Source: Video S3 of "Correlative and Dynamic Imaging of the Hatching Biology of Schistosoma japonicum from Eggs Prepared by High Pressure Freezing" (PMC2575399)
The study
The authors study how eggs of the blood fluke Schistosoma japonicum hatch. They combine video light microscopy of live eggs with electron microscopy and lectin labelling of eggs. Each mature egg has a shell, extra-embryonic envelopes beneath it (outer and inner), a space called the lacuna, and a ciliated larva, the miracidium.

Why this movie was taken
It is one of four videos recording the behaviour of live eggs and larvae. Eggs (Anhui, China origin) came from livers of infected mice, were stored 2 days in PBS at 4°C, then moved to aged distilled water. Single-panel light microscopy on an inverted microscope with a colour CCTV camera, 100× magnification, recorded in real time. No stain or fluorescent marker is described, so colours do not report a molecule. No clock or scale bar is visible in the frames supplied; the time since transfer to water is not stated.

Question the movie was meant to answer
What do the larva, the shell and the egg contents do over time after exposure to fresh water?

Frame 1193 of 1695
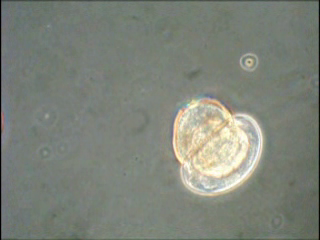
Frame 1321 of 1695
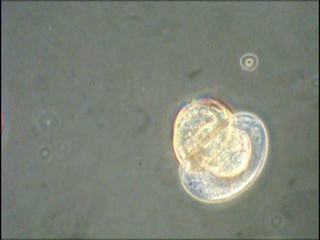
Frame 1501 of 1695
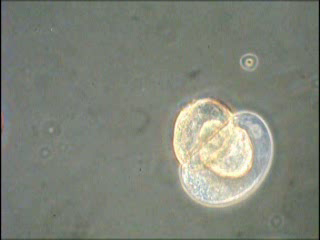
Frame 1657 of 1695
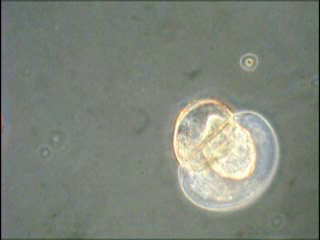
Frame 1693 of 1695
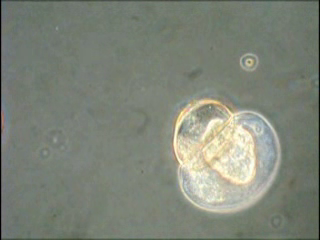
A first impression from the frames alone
The sac fluid stays poorly mixed beside a vigorously moving larva. Seen: one side of the sac keeps a granular cloud while the side holding the vesicle stays largely clear for more than 400 frames, although the larva rolls, pulses and stretches between them. The cloud spreads only slowly. Established knowledge: free miracidia bear beating cilia that should stir nearby fluid strongly. Inference: the cilia may be inactive, the larva may still be wrapped in its own inner membrane that shields the sac, or the sac contents may be a gel or divided into compartments. Any of these would add a stage to hatching that the notes do not define.

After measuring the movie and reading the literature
Uneven sac fluid beside hatching larva still moves
In one filmed blood-fluke egg, the fluid sac around the emerging larva stays cloudy on one side and clear on the other for hundreds of frames, yet the fluid moves, and in one clear episode bright material passes from the cloudy side toward the clear one, so the contents are not a set gel.

What cannot be tested comes first: cilia, membranes and viscosity are not resolved in this compressed video, so the cause of the uneven sac is open. Everything about S3 rests on one egg.

After the shell splits (about frame 1081) a sac swells out while the larva stays lodged across the slit. The reader's cloudy and clear sides are real. The brightness difference grows from -12 at frame 1240 to +36 at 1440, then holds near 27-35. It develops and plateaus.

The inference of little stirring is not supported. Granule texture turns over within about 24 frames, and velocimetry shows drift in the cloudy pocket well above a stationary bubble. I counted fast streaks at the boundary between the sides in every 36-frame window: 4 of 12 windows pass all criteria, against 0 of 12 in the ring outside the sac. One is strong and visible by eye: about frames 1573-1609, bright material runs from the cloudy bottom toward the clear side at 0.8-0.9 px per frame. Two other windows go the opposite way and one is mixed and weak. Eight windows show none. So there is intermittent exchange in projection; free circulation was not shown. Several single-window tests failed or were marginal.

The simplest reading is incomplete mixing in early sac swelling, with the larva acting as a plug. Other movies give partial support. S1 and S4 look uneven early and more even once the larva moves inside the sac, a lasting one-sided cloud being absent in 2 of 2. But the measurements are weak: S4 falls from 13.7 to 8.6 and then overlaps its early range, and S1 shows no clean fall because the larva crosses the box.

A swollen vacuole filling much of the clear side is quite possible, as Fig. 1C labels such a crescent; a streak could pass over it. The authors state that viscosity rises; that may slow mixing, but a set gel is hard to square with the motion. A larva still wrapped in its inner envelope is unlikely given Fig. 6A. Slowed cilia remain open: in S. mansoni, larvae in ruptured eggs carry active p38 MAPK on cilia, and activating it slows swimming.

The paper does not describe this asymmetry, and I found no paper measuring flow in the sac. What is new is a small description from one egg. No new hatching stage is needed.

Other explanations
1. Clear pocket largely a swollen vacuole (about 25%, may coexist). For: Fig. 1C labels a clear crescent beside the larva as vacuole; text says vacuoles expand with the sac; S4 frames 25-70 show bounded clear bodies. Against: no sharp lower border, and the 1582 streak enters the pocket in projection; it could pass above or below a vacuole, so not excluded.
2. Viscous contents slowing mixing (about 25% as contributor; set gel about 3%). For: the paper says the medium becomes increasingly viscous. Against a set gel: granules, streaks and vesicles move.
3. Cilia inactive or slowed (about 12%). For: S. mansoni larvae in ruptured eggs show active p38 MAPK on cilia, and activating it slows swimming (PMC3040701); 8 of 12 windows show no fast flow. Against: rapid ciliary beating reported before rupture; flow exists. Cilia not resolved.
4. Larva still in its inner envelope (about 3%). Against: the paper reports that layer degraded and Fig. 6A shows cilia facing the lacuna; but those were other eggs.
5. Optics (halo, focus, thickness) as a contributor to the brightness contrast (about 15%).
Percentages overlap.

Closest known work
Nearest: PMC2575399 (opened, the source). Same sac, vacuoles, granular contents and rising viscosity, with Fig. 1C close to this stage. Left as new: only the description that contents stay two-sided while moving, in one egg.
PMC3040701 (opened at passages): S. mansoni, p38 MAPK active on cilia of larvae in ruptured eggs, inactive in free swimmers; activation slows swimming. Differs: other species, no sac or fluid flow.
PMC8758135 (opened at passages): confinement alters flow and mixing around a swimming alga; physical analogue only.
Searches found no paper measuring flow in a schistosome hatching sac; title and abstract search only.

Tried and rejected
Tangential correlation in radial bands: right-pocket peaks low and sign-inconsistent, so no counterflow claimed. Closed eddy in the clear pocket: not claimed, vesicle identity uncertain and only one window (1294) shows opposite directions, barely above limit. Dense optical flow gave large false vectors in empty background. Shuffle limit alone was too lenient outside the sac, so mirror and speed criteria were added and all windows counted. S1 evening-out index did not fall cleanly. Ciliary beat not attempted: not resolvable.

